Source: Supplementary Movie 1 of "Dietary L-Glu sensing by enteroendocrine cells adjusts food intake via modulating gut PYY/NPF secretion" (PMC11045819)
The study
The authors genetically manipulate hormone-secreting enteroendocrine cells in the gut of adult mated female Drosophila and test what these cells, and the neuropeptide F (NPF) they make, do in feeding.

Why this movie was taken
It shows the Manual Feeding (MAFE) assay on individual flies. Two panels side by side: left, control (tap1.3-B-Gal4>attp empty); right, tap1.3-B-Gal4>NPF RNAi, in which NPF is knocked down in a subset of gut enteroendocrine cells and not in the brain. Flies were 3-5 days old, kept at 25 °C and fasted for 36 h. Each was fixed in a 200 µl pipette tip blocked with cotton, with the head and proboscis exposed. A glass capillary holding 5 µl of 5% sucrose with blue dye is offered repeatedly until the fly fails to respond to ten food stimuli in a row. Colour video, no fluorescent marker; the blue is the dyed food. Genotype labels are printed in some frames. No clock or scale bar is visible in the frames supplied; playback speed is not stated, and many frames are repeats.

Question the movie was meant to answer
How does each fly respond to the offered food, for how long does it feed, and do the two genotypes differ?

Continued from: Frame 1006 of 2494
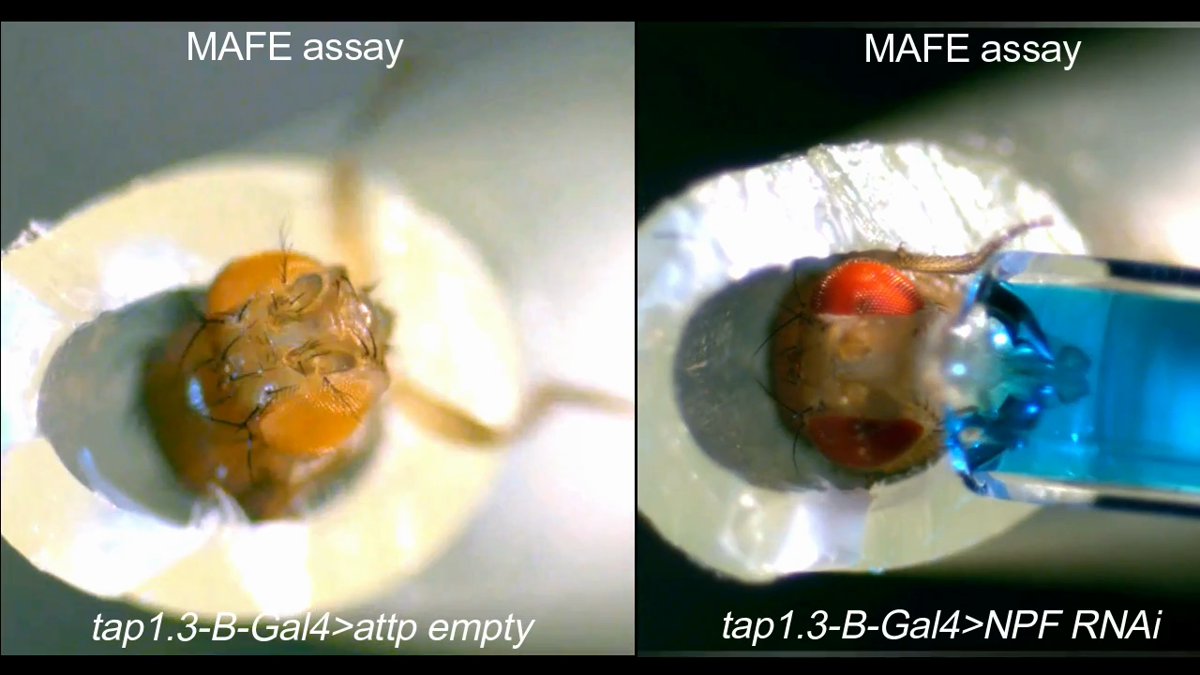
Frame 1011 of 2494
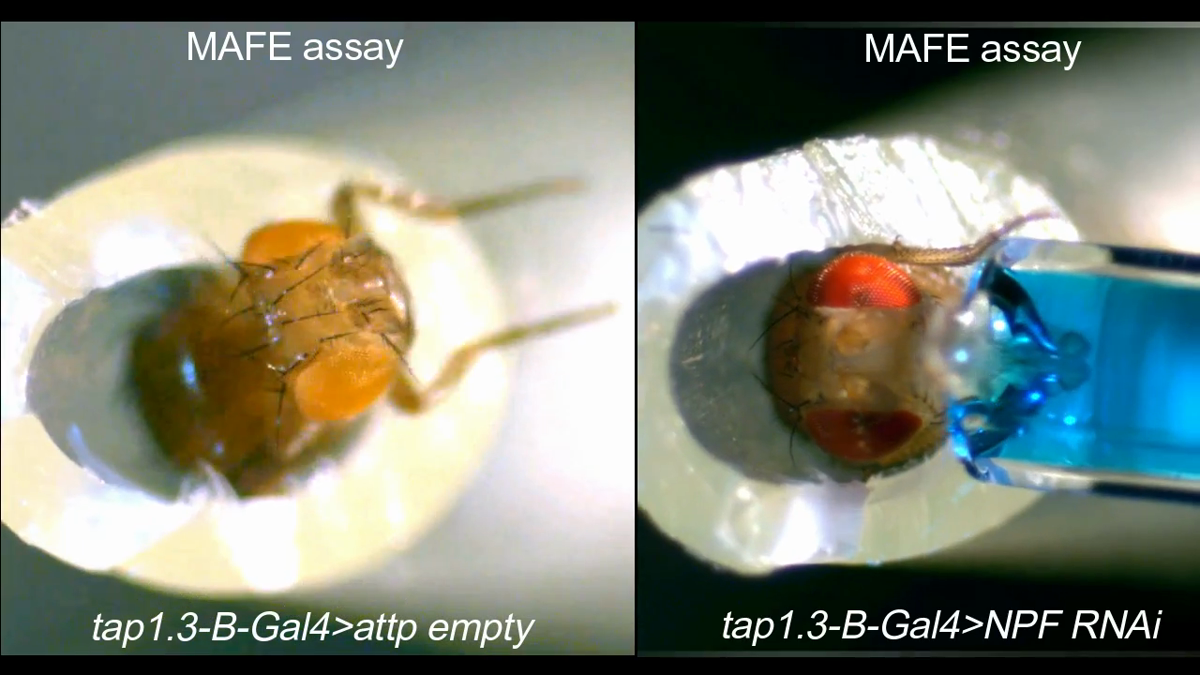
The control fly makes a quick, coordinated postural movement with no food in front of it. Within five frames its head pitches on the neck, turning the antennae and face away from the camera and exposing the top of the head and the thorax behind it. Both forelegs swing from their spread posture to reach forward side by side. The head moves relative to the pipette tip, so handling alone does not explain the change. Neck and leg motor circuits are probably acting together, in a search for the lost food or an attempt to gain a foothold. This argues against simple fatigue, but reaching is not evidence of renewed hunger. No proboscis projects beyond the head, though the new pitch could hide a partial extension, and with no capillary offered, satiety is still untested.

The knockdown fly stays in its bout, mouthparts in the sucrose and foreleg at the rim, so this interval adds nothing new about gut NPF.

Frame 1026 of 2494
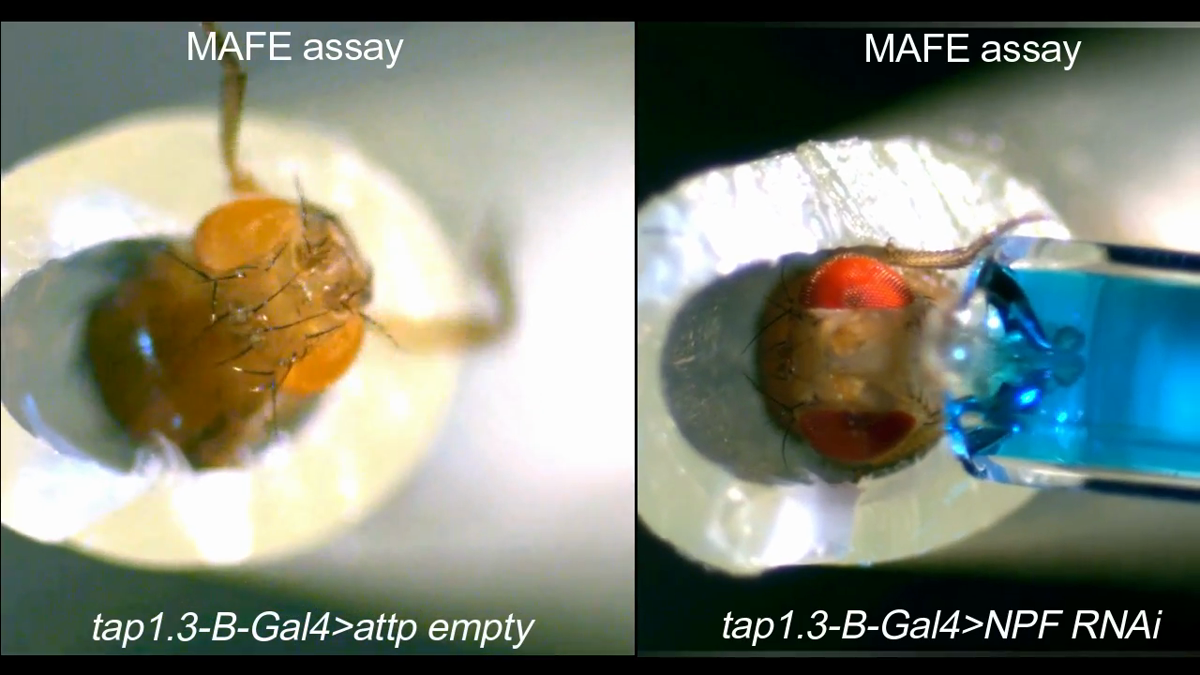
The control fly is still probing empty space, but its forelegs no longer move as a matched pair. From reaching forward side by side, one swings progressively out to the side and stays there, while the other flexes, extends forward, then bends again. Its head also turns relative to the thorax, bringing one eye more into view and hiding part of the other; the drift of the whole pipette tip is handling.

In insects generally, a leg that loses its foothold makes repeated searching movements, and this unequal flexing and reaching probably reflects such a program, with the neck muscles adjusting head posture. The legs do not meet here, so grooming is a weaker explanation for this interval. No extended proboscis is visible and no sugar is offered, so neither hunger nor satiety can be inferred.

The knockdown fly keeps its mouthparts in the sucrose with its foreleg at the rim. Its bout continues, but the two flies' access to food is still unequal.

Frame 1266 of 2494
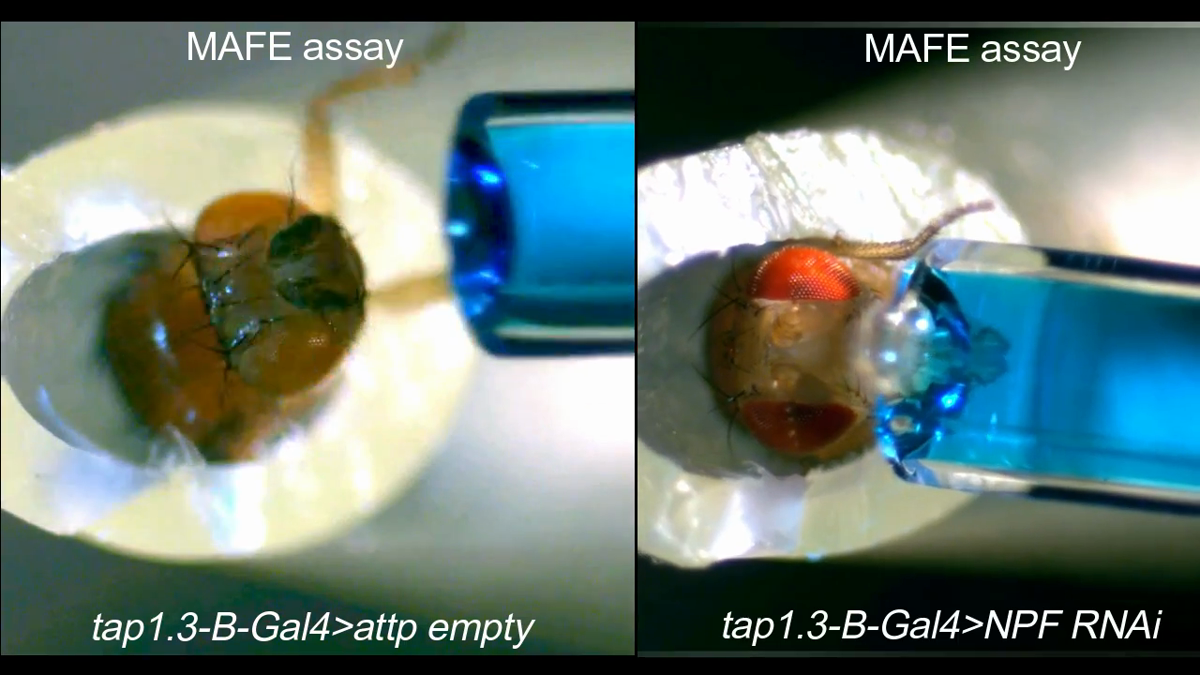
The control fly now faces sucrose again, the first chance since its bout ended to test whether its feeding drive is really down. Until then, with no food present, its forelegs kept flexing, reaching and crossing in front of the head in changing combinations, and no proboscis showed. In the current frame the capillary has returned. One foreleg reaches to its rim while the other is held out to the side, yet no extended proboscis bridges the gap to the food. The darkened face is probably shading by the glass.

A hungry fly usually extends its proboscis when its tarsi taste sugar, so its absence is consistent with satiety signals damping that reflex. However, the leg may touch only clean glass, and the offer may have just begun. This is not yet a refusal.

The knockdown fly keeps its mouthparts in the sucrose throughout, despite small shifts of head and capillary. Its bout has outlasted the control's first one in the movie, as expected if gut NPF promotes meal ending, but recording times may not be matched.

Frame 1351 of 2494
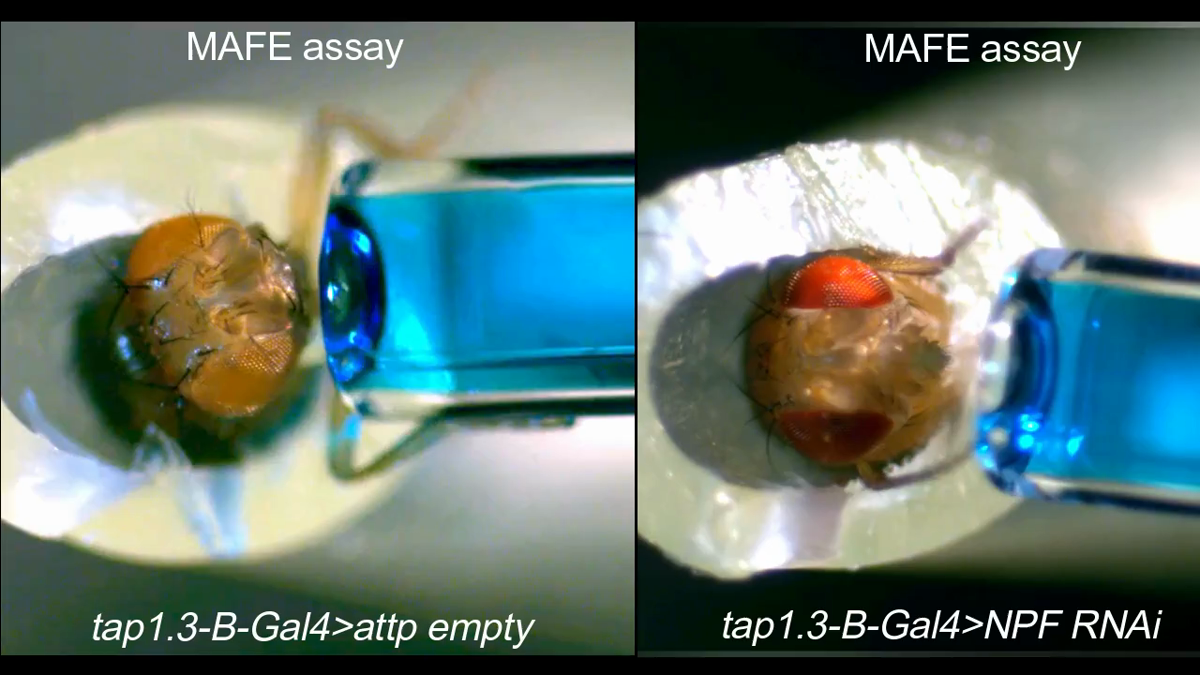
The knockdown fly has now broken off its long bout, while the control is failing to respond to a close, sustained offer. In the knockdown, the dark mouthpart lobe leaves the liquid and the food surface smooths while the capillary is still against the head. By the current frame, the capillary has moved away and no extended proboscis clearly bridges the gap. Withdrawal before separation suggests that the fly reduced its own extension drive, probably through satiety or taste adaptation, although handling may have contributed.

The control's face stays close to the food, with one foreleg flexed along the outside of the glass, but no labellum indents the smooth food surface. This strengthens the case for suppressed proboscis extension, though clean glass may give its tarsi no sugar, and it is far short of ten refusals.

The knockdown's bout can therefore end with gut NPF reduced, so any braking role is probably partial or shared with other signals. Whether it resumes feeding is the next test.

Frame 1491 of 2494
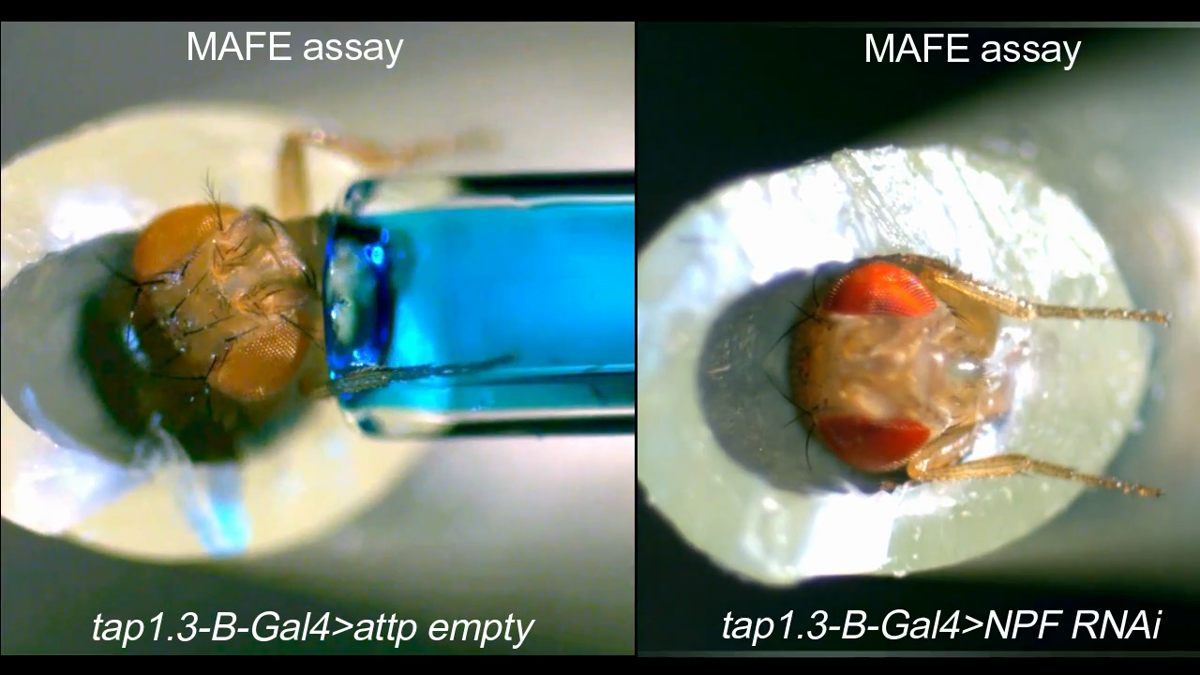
The control fly has switched feeding back on, so its earlier stop was a pause and not the end of its meal. For the first half of the interval the sucrose stays at its face with a smooth food surface, while one foreleg swings off the outside of the glass and comes to lie across the capillary mouth. The proboscis then extends beside the face: the food surface buckles, a brown rostrum bridges the gap, and a dark labellar lobe sits beyond the surface, where it remains in the current frame. Sugar reaching the tarsus at the capillary mouth probably re-triggered extension. The capillary had been at the face for about 150 frames before this, which suggests a raised response threshold, probably partial satiety or taste adaptation, or simply that the tarsi had met only clean glass until then.

The knockdown fly, now without food, also has an excitable proboscis motor system. With no capillary near it, its proboscis extends fully into empty space as the forelegs flex, folds again within about ten frames, and the forelegs then sweep about. Residual sugar on the labellum or tarsi, a search for the lost food, or proboscis cleaning could explain it, and it is not renewed feeding. Both flies therefore retain feeding drive after a first long bout, which weakens a simple contrast between a sated control and a hungry knockdown. The knockdown needs a new offer for a fair comparison.

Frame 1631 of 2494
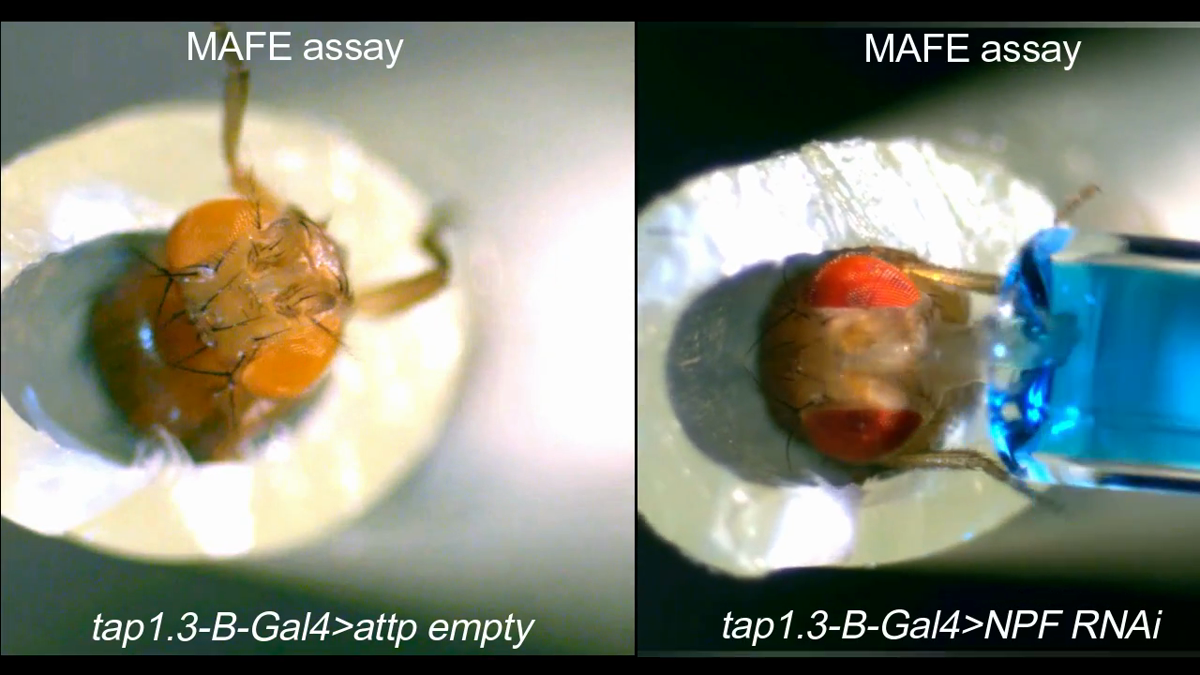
The knockdown fly has switched feeding back on, while the control ends a second, shorter bout. When the capillary returns, the knockdown's proboscis is still folded as the forelegs reach the rim. With the glass against the head, the food surface is at first smooth; about 30 frames later it bends inward around the mouthparts, and a dark labellar lobe lies in the liquid. As the capillary eases back, the pale rostrum stays extended across the gap. Tarsal or labellar sugar contact probably re-triggered extension, so this fly's stop was also a pause.

The control's rostrum stays out and its labellar lobe stays in the sucrose for most of the interval. The lobe then draws back while the glass is still against the face, the food surface loses its bulge, and as the capillary moves off a short dark stump of proboscis folds beneath the head. The forelegs then reach out and spread, and the head turns, so leg and neck circuits still work and the change is specific to feeding. Falling drive to the proboscis extensors, from satiety feedback or taste adaptation, probably ended this bout.

Each fly has now paused and resumed. The knockdown's longer first bout and quicker return to food fit weaker satiety feedback without gut NPF, but swallowing remains hidden, the offers differed, and this is one fly per genotype.

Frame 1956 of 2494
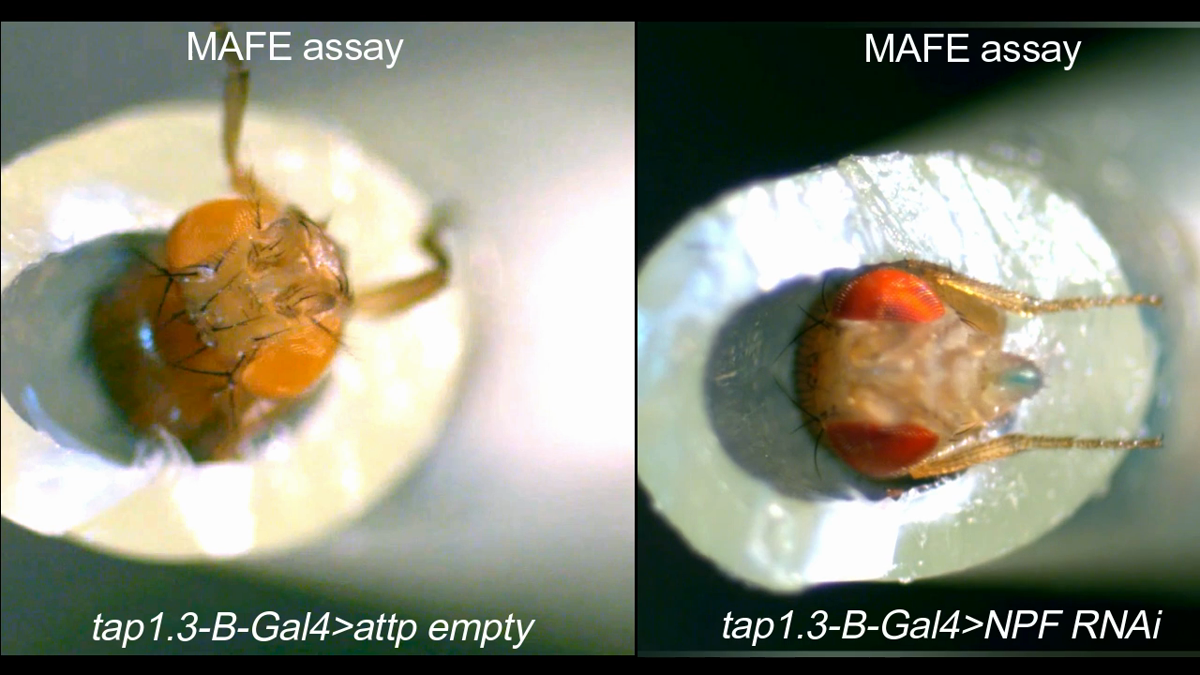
The knockdown fly feeds through the first part of this interval and then lets go of the food before the food leaves. Early on, its mouthparts go deeper into the sucrose as the capillary comes closer, and the food surface bends around them, so the restarted bout was more than a brief touch. The dark labellar lobe then leaves the liquid abruptly and the food surface smooths while the glass is still against the face. Once the capillary is gone, only the tip of the proboscis projects beyond the face, creeping slightly further out, while both forelegs reach forward, nearly parallel and quite still.

A small amount of dyed food shows at the labellum and stays about the same size, either as a surface film or as liquid held between the lobes. This confirms that the mouthparts took up liquid, but not that the fly swallowed it. Residual sugar there probably sustains some taste input, which could explain the incomplete folding. Because the labellum left the sucrose while it was within reach, the stop probably reflects falling drive to the proboscis extensors, from satiety feedback or taste adaptation, and not food removal. It is the same kind of withdrawal that ended this fly's first long bout and both of the control's.

The control recording is a held frame for almost the whole interval, so its stillness is not behaviour, and its ten refusals were not seen.

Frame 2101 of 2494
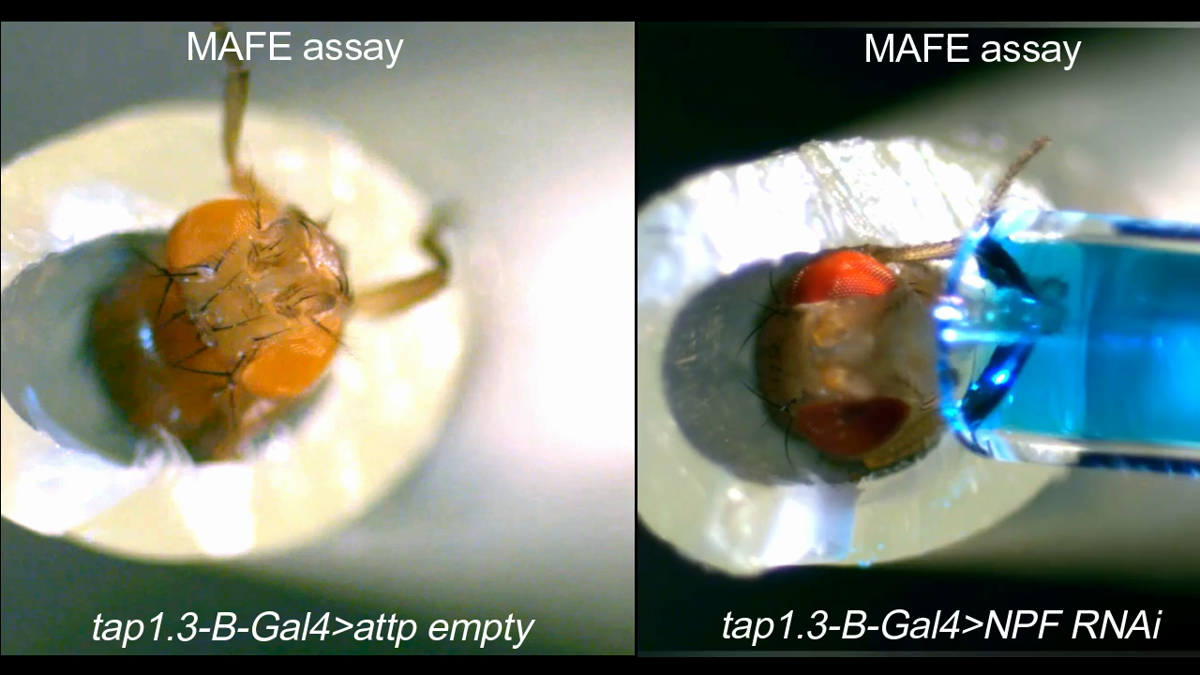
The knockdown fly brings dyed liquid back out through its mouth, takes it in again, and then restarts feeding. With no capillary in view, the small film at its labellum swells within about 20 frames into a round drop roughly a quarter as wide as the head. The capillary then passes in front of the fly without visibly touching the drop and moves off. The drop shrinks as the proboscis extends fully into empty space, and it is gone at full extension; the proboscis then partly folds. Because the drop grew with no food near, the liquid came from the fly itself, so dyed food had been taken in. It was probably crop fluid: other flies move a drop of crop fluid out and back in, a behaviour called bubbling (PMC5908842). Shrinking with no glass nearby suggests that the fly sucked it back.

When the capillary returns, the food surface is at first smooth; about 30 frames later the proboscis extends through it and the mouthparts lie deep in the sucrose, while one foreleg swings out beside the glass. The last stop was therefore another pause. Repeated return to food fits weak meal-ending feedback without gut NPF, but a full crop need not stop feeding at once, and starved flies normally take several bouts in this assay (PMC4687088). The control remains a held frame, so it offers no concurrent comparison.

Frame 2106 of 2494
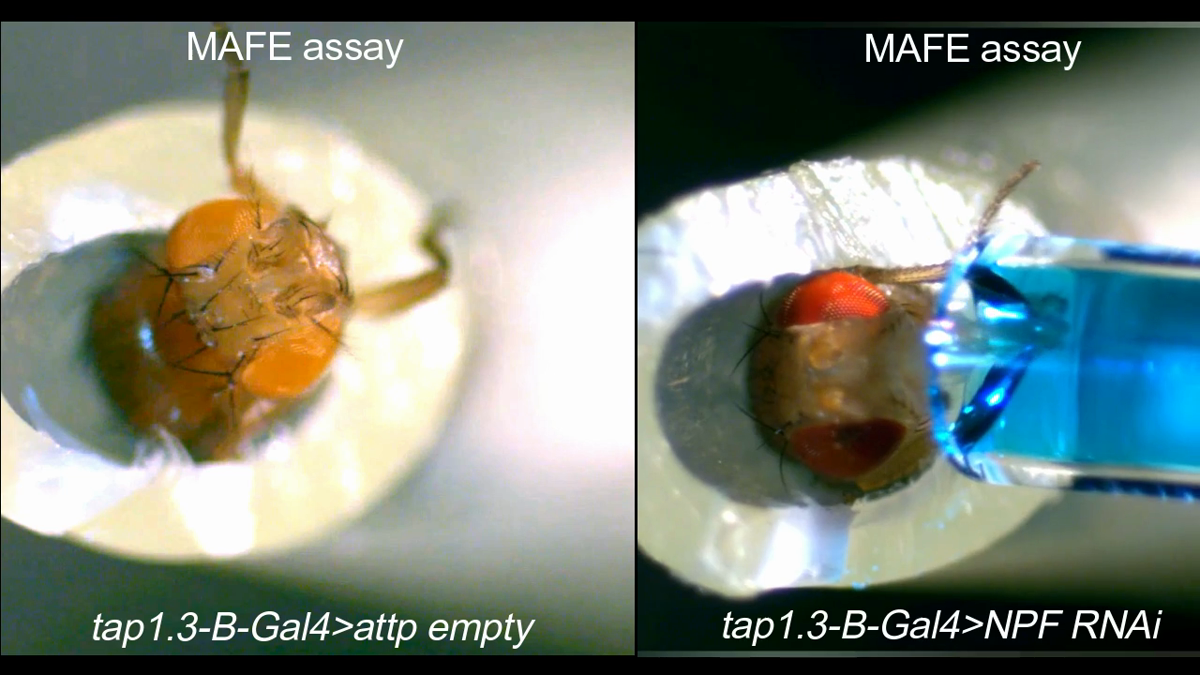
The knockdown fly simply continues the bout it has just restarted. Its labellum stays in the sucrose as a dark lobe, with the food surface still bent inward around the mouthparts, and one foreleg remains extended beside the glass. The head, pipette tip and capillary shift together, with the glass ending slightly closer to the face. This is mostly handling, so the marginally deeper position of the mouthparts is not evidence of stronger extension.

The fly does not pull back as the setup moves, which suggests that the renewed labellar sweet input is already holding the proboscis extensors active, as in its first bout. The interval is only five frames, too short to show whether this bout will last, and pumping remains hidden. The control is still a held frame, so nothing new can be said about gut NPF.

